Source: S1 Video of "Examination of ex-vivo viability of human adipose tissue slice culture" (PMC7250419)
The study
The authors cut human subcutaneous adipose tissue from surgery into 500 µm slices, keep them on membrane inserts at an air-liquid interface for up to 14 days, and test the state of the tissue with histology, immunostaining, insulin stimulation and live imaging. The tissue contains adipocytes, stroma cells and immune cells.

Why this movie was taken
It is part of the live-imaging test of slices, here on day 7 in vitro in medium without serum (0% FBS). Green is Calcein-AM, which is non-fluorescent until esterases inside cells convert it to calcein, so it reports cell metabolism. Red is propidium iodide, which reports apoptosis/necrosis. The methods state that dye medium replaced the culture medium 15 minutes before imaging, on a confocal microscope at 35 °C and 5% CO2. Single panel, 14 frames; no clock, scale bar or labels in the frames shown. The frame interval, donor and body site are not stated. It is not stated whether frames are single planes or projections.

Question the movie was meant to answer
What do the two dyes show about the state of cells in the slice on day 7, and does either signal change during imaging?

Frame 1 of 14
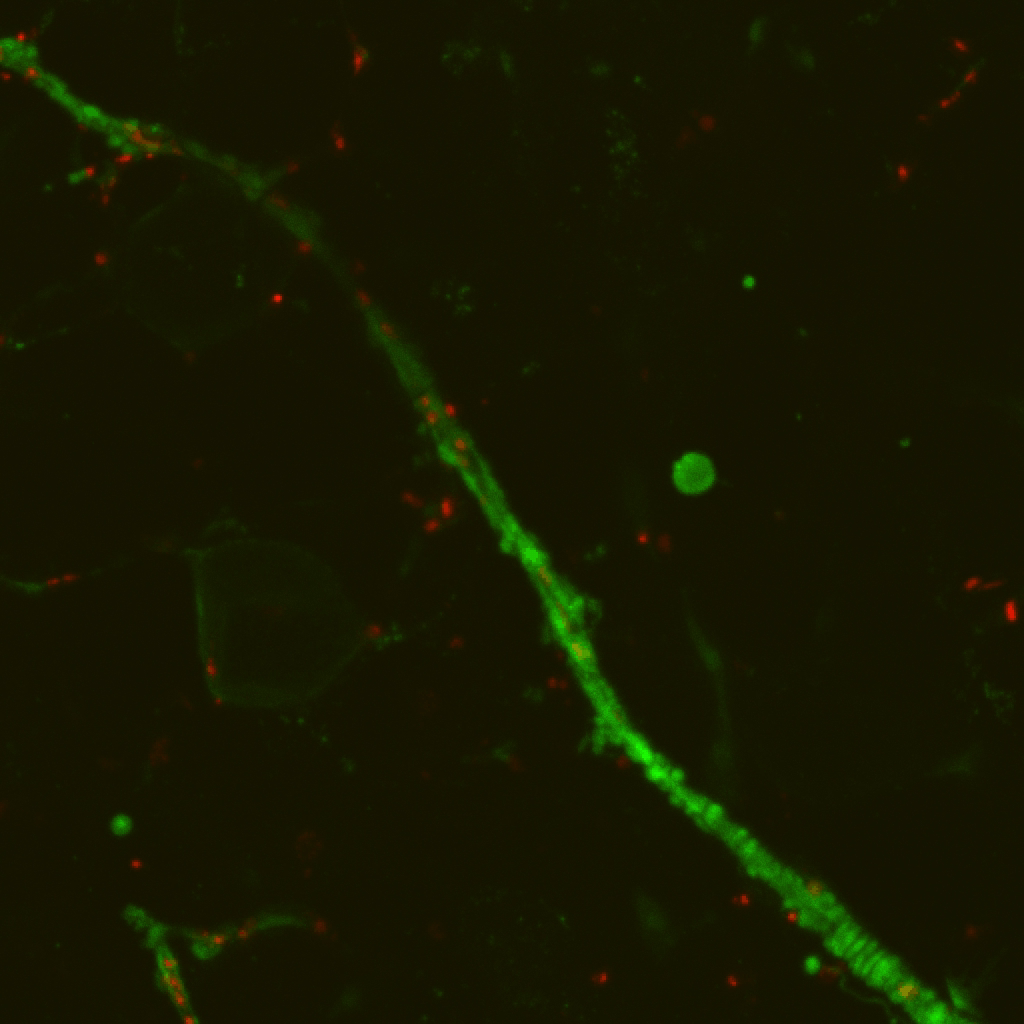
This slice of human fat is a packing of adipocytes, each a large lipid droplet wrapped in a thin film of cytoplasm, served by small vessels and stromal and immune cells. In the body, adipocytes store and release lipid while vessels supply oxygen and fuel; here, after seven days without blood flow or serum, cells depend on diffusion. The dyes test two properties: live cells cleave Calcein-AM and hold calcein behind an intact membrane, while propidium iodide enters only when the membrane fails and then binds nucleic acid.

At the start, survival is uneven. A microvessel crossing the field retains most of the calcein, and the close-set transverse bands at its wider end look like smooth muscle cells wrapped around an arteriole. Propidium-positive nuclei also lie along it, some elongated with its axis; these are possibly dead endothelial cells inside a living muscular wall. A smaller branched vessel likewise mixes both signals, and other dead nuclei are scattered through the tissue. Adipocytes show only faint calcein rims, which could mean low viability, but also very thin cytoplasm, poor dye loading or an unfavourable focal plane. The bright spheres may be rounded cells or lipid droplets that took up dye.

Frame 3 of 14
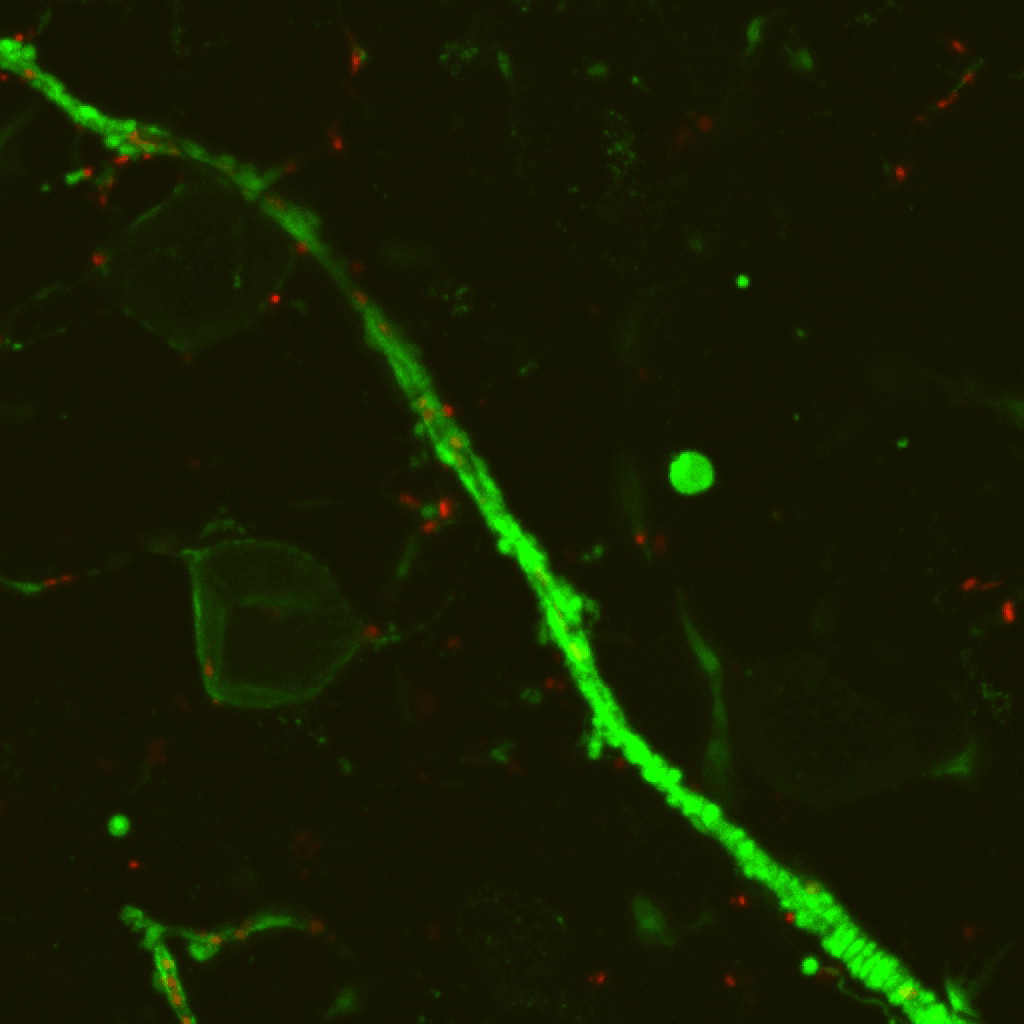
Living cells are still converting Calcein-AM, so their calcein builds up over these frames while the propidium iodide pattern stays essentially the same. The vessel wall brightens step by step along its length, including its initially dim upper stretch. Esterases are probably cleaving dye that is still diffusing into the slice, and intact membranes are trapping the product. A focus shift could contribute, but the same dead nuclei stay visible and do not brighten, which argues against it as the main cause.

Slower or less accessible cells are now emerging. A spindle-shaped cell beside the vessel, probably stromal or part of a capillary, shows its long processes, and other small cells between adipocytes gain signal. One adipocyte's cytoplasmic film fills in around its lipid droplet, and a fainter outline appears beyond the spindle cell. The dim rims in frame 1 therefore partly reflected incomplete loading. No clear new deaths appear, although bright calcein now partly masks propidium-positive nuclei within the vessel.

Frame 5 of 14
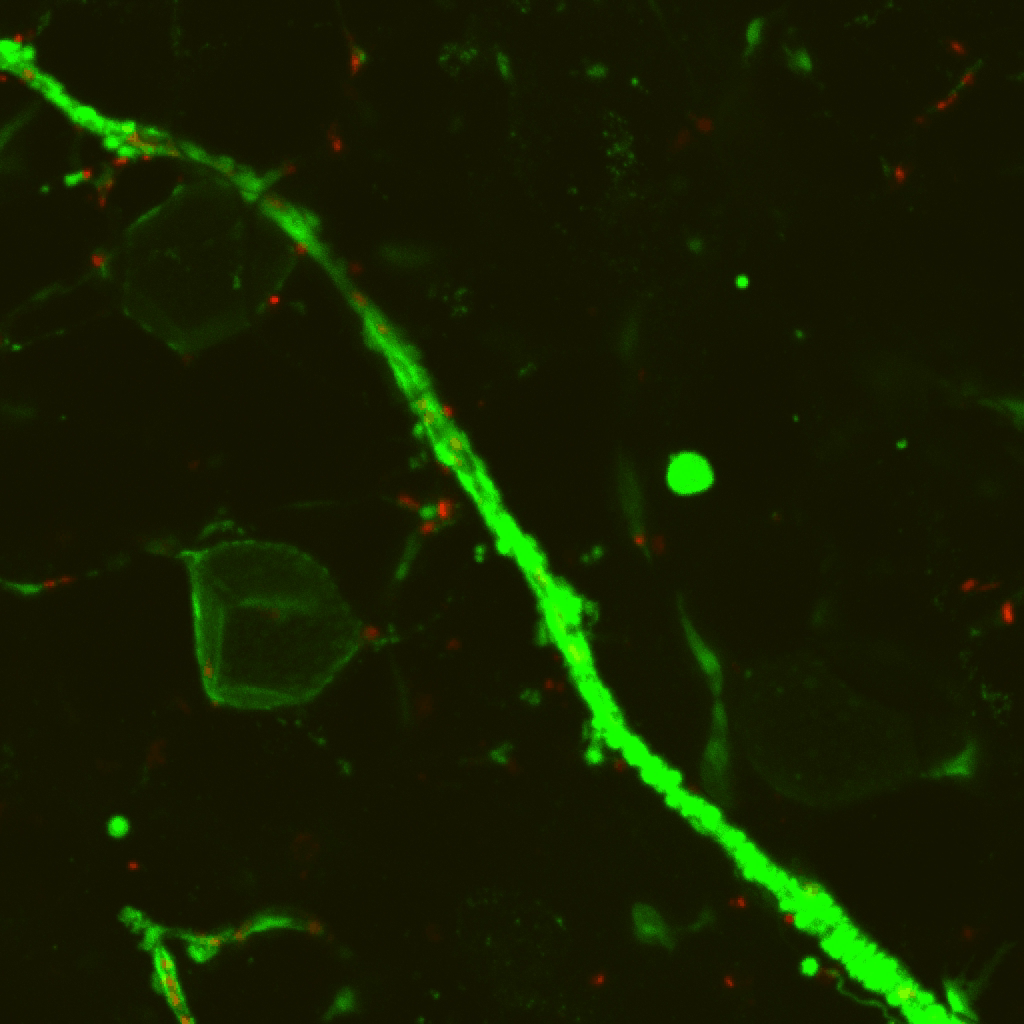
The surviving cells keep hydrolysing Calcein-AM and holding the product, so loading is still far from plateau. The most polyhedral adipocyte brightens over its whole surface, including the flattened facets, which is what a thin film of living cytoplasm stretched over a lipid droplet would give. Because that membrane retains calcein, the propidium-positive nuclei on its border probably belong to adjoining capillary or stromal cells. Two other adipocyte outlines gain faintly, as do the spindle cell and its neighbours. In the arteriole wall the muscle bands blur together because the signal nears saturation, so this is not evidence of contraction.

A small paired calcein-positive body now lies just off the vessel's edge, where a small protrusion was visible one frame earlier. It could be an immune cell moving away, a shed bleb, or material drifting into focus.

Almost all propidium-positive nuclei are the ones seen at the start. The exception is a nucleus on the outer edge of the arteriole's upper half, barely above background in frame 1, which now stands out. One perivascular or wall cell may have lost its membrane barrier during imaging, although slow dye penetration to a cell already dead would look similar.

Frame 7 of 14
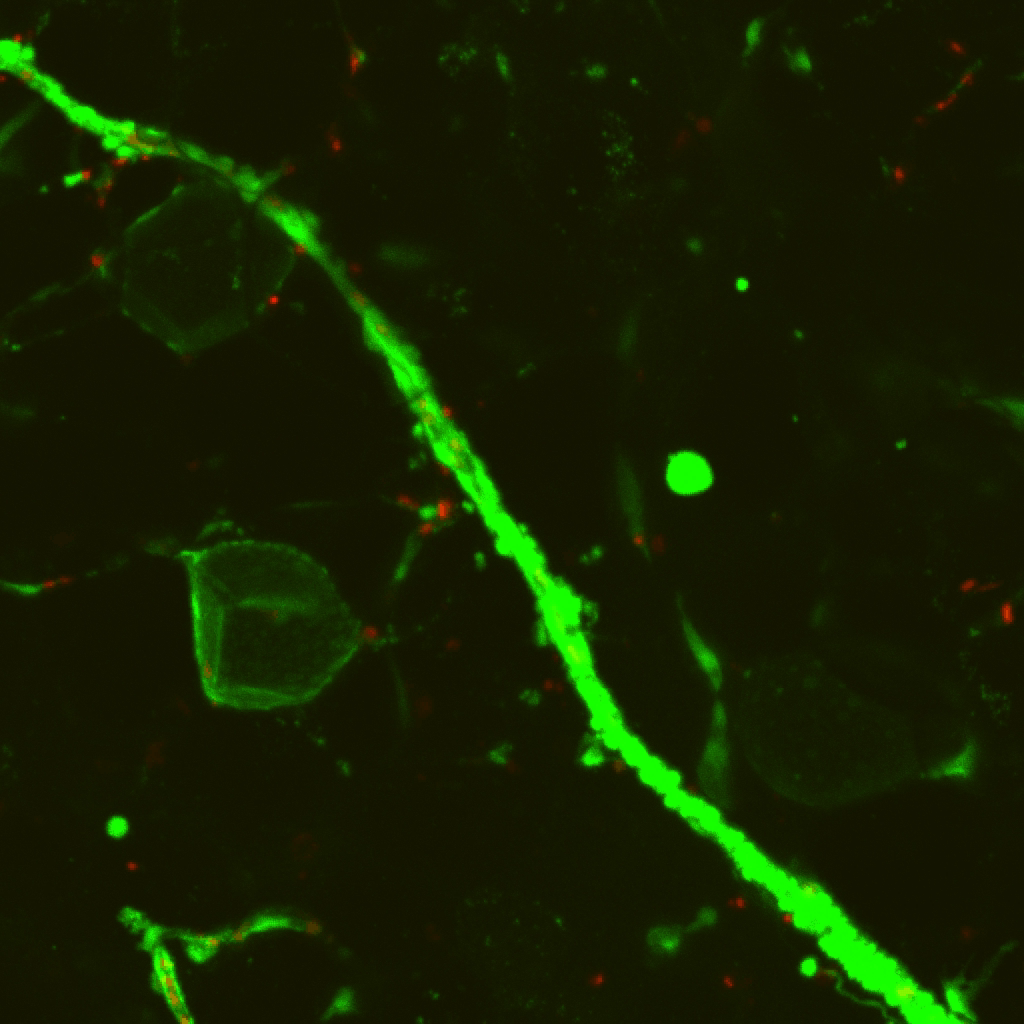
The clearest change is in one small calcein-positive cell between the lower branched vessel and the wide end of the arteriole, which is remodelling its body. In frame 5 it was elongated with a faint side process. Its body now rounds up and shifts by roughly half its length, partly toward that process and partly sideways. The process itself hardly lengthens; its end fills with calcein and swells into a distinct bulb. Neighbouring cells hold their places, so stage drift is unlikely. Moving cell contents around an anchored process would require working actin and myosin, and hence ATP, so this cell is probably alive and motile, perhaps a macrophage or stromal cell, although the dyes cannot identify it.

Along the arteriole, another small calcein-positive body appears off the wall, while the paired body seen earlier has become more compact but hardly moved. That weakens the idea that it was migrating away; blebs or rounded cells remain possible.

Loading continues elsewhere: the polyhedral adipocyte's facets gain about another third and the spindle cell about 40% since frame 5. Propidium iodide still marks essentially the same nuclei.

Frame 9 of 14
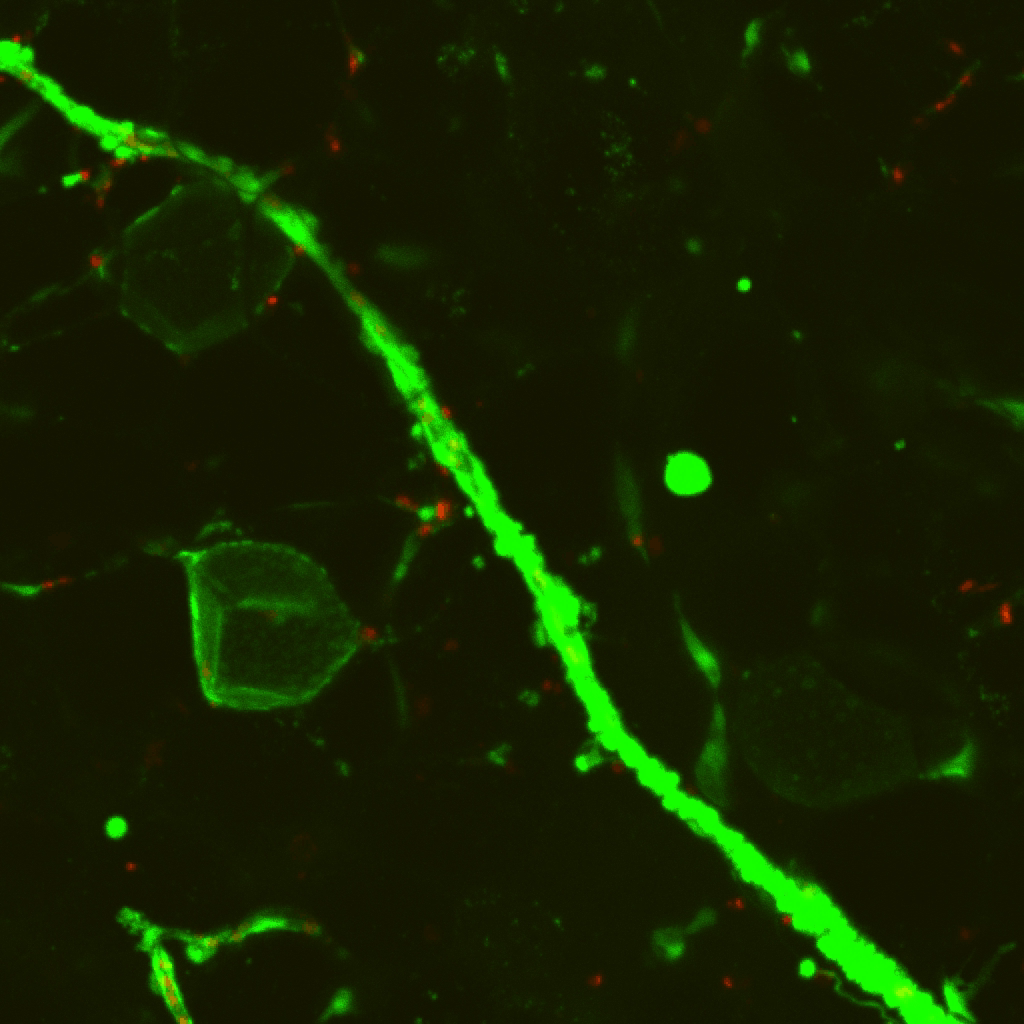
The surviving cells are still accumulating calcein, but more slowly. Since frame 7 the polyhedral adipocyte's facets and the spindle cell have each gained nearly another fifth, while the dimmer adipocyte beside the spindle cell gains little more in absolute terms and stays many times fainter. Dye cleavage therefore still outpaces leakage, export and bleaching in the bright cells. Propidium iodide marks almost the same nuclei, so the deaths seen at the start are not visibly spreading.

The main activity is in a small cell on the outer side of the arteriole. Its compact body shifts outward, mostly in the first step, ending as a bright knob still joined to the wall by thin strands. The neighbouring nuclei and spindle cell barely move, so drift does not explain it. A perivascular macrophage or stromal cell crawling on its processes would look like this, but a bleb on a stalk is also possible. The motile cell near the wide end of the arteriole keeps its bulb, and its body becomes more angular while moving about half as far as in the previous interval, so its movement has slowed.

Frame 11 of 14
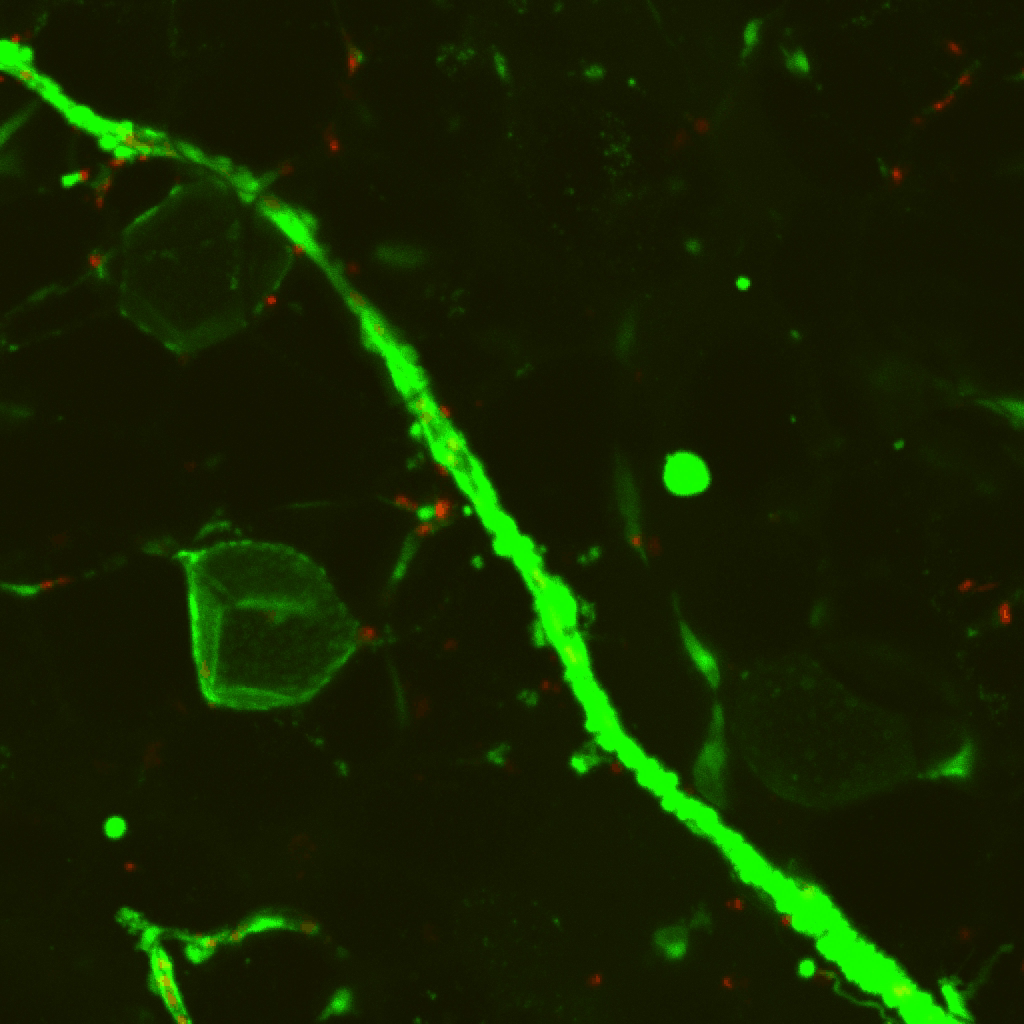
The motile cell between the branched vessel and the arteriole has stopped travelling and begins to give up its process. The smooth bulb frays into a ragged fan with several short points, the neck thins, and the process loses about a third of its calcein signal while the rounded body keeps its own. The cell is probably starting to withdraw the process, although fragmentation of the bulb or a tilt out of focus could also contribute. A fraying tip with no further advance of the body suggests that the process was exploratory rather than the start of sustained migration.

Beside the arteriole, the knob loses its smooth round outline and becomes an irregular lobe with a thicker link to the wall, creeping only slightly further out. Such reshaping fits a live perivascular cell adjusting its protrusions, but a bleb changing shape remains possible.

Near the opposite, narrower end of the arteriole, a small calcein-positive body beside a cluster of dead nuclei has dimmed almost to background. It gains no propidium iodide, so it may be a leaking cell fragment without a nucleus, or a body leaving the imaged depth.

The polyhedral adipocyte and spindle cell still gain calcein slowly, and no new propidium-positive nuclei are evident, so their membranes remain intact.

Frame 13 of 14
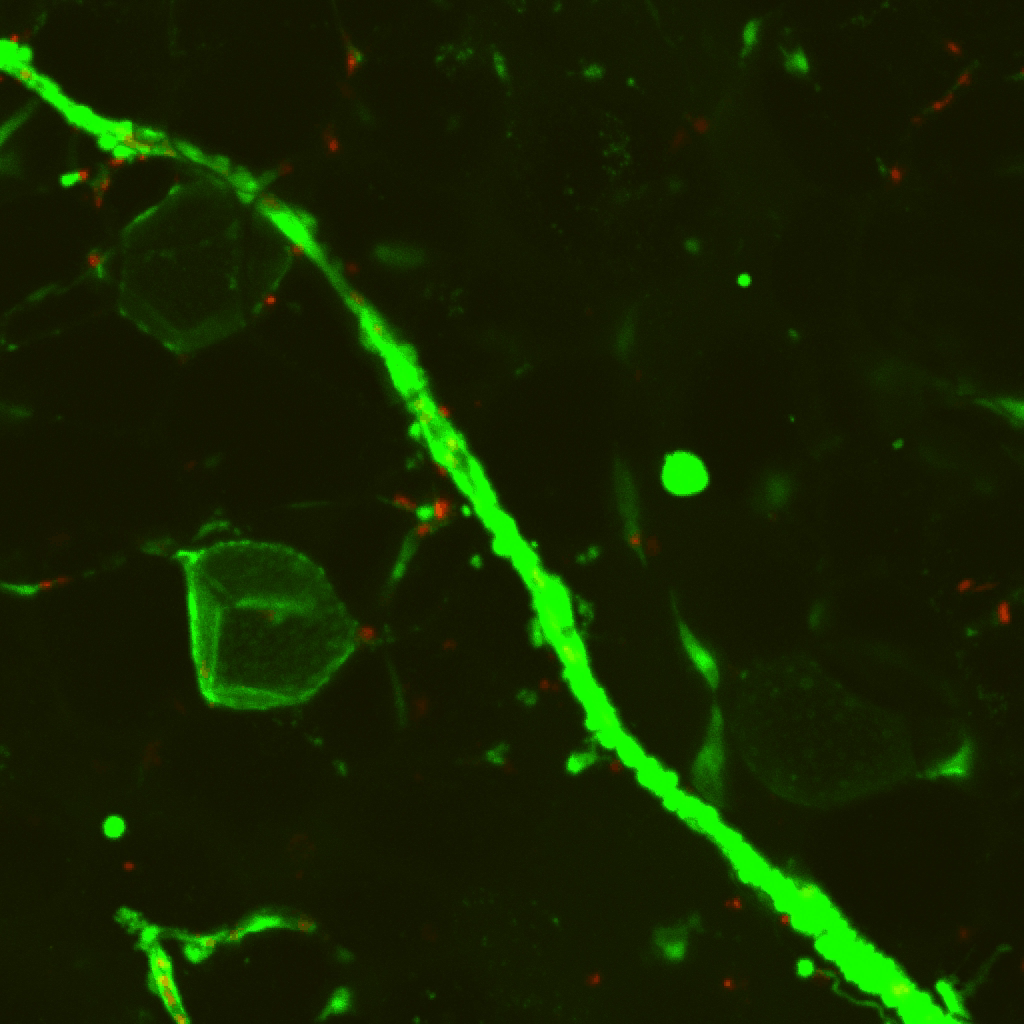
The motile cell between the branched vessel and the arteriole continues to withdraw its process. The ragged fan shrinks to a small lobe close to the body, the process loses roughly another 40% of its calcein, and a tiny separate speck lies beyond it, possibly material left behind as the tip retracts. The body turns from rounded to angular with short corners and hardly travels. Its cytoskeleton is probably still active, since the process is shortening back toward an otherwise stationary cell.

Beside the arteriole, the irregular lobe draws into a smoother club, still tethered to the wall, slightly further out and at a slightly different angle. Repeated remodelling without separation favours a live cell's protrusion over a passive bleb, but does not prove it.

A diffuse calcein-positive body emerges near the large bright sphere, where a much fainter haze had come and gone since frame 9. It is faint at first and then clearer. Because neighbouring cells keep steady focus and load only slowly, this is probably a cell or rounded body moving toward the imaged depth; late dye loading is less likely but possible.

The adipocyte's calcein still creeps up and the arteriole's stays saturated, and propidium iodide marks no clear new nuclei, so membrane failure is still not visibly spreading.

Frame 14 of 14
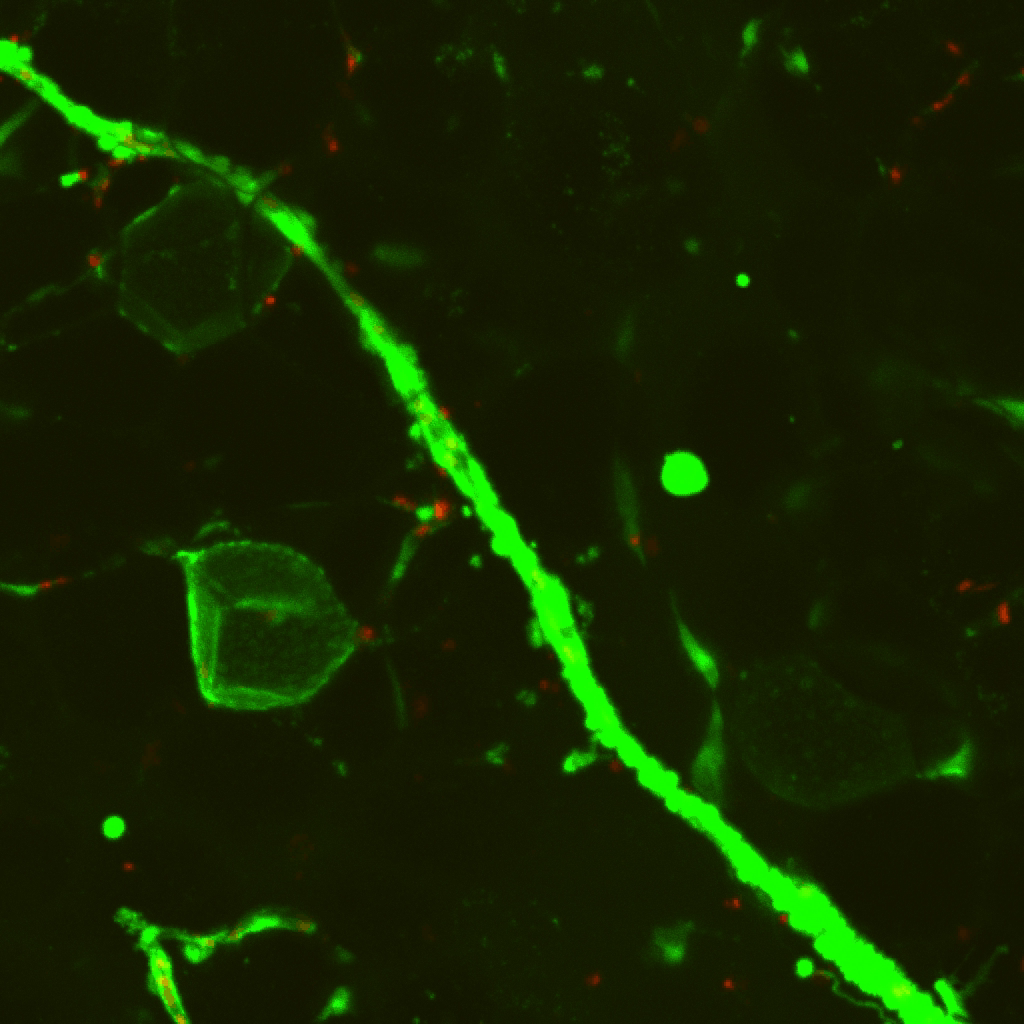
The motile cell has now drawn in most of its process: only a short stub remains on the angular body, with a faint beaded trail beyond it, as a retracting tip can leave behind. Beside the arteriole, the tethered club stretches into a slimmer, more irregular form as its bright tip creeps a little further out, so that protrusion is still being remodelled.

The diffuse calcein-positive body near the large bright sphere shifts further from it and dims, while its neighbours stay put. Late dye loading would have brightened it in place, so this is more likely a live cell, perhaps an immune cell, passing through the imaged depth, although a loose floating body could do the same.

Over the movie, calcein rose fast and then ever more slowly in adipocytes, vessel wall and stromal cells, reporting esterase activity and intact membranes on day 7 without serum. The brightest adipocyte and the spindle cell were still gaining slightly, by about 30% and 20% after frame 9. Propidium iodide's total signal stayed within 3%, and only one nucleus, on the arteriole's edge, clearly gained it, so most visible deaths preceded imaging; bright calcein could hide others in the arteriole. Neither dye tests lipid storage or insulin response.

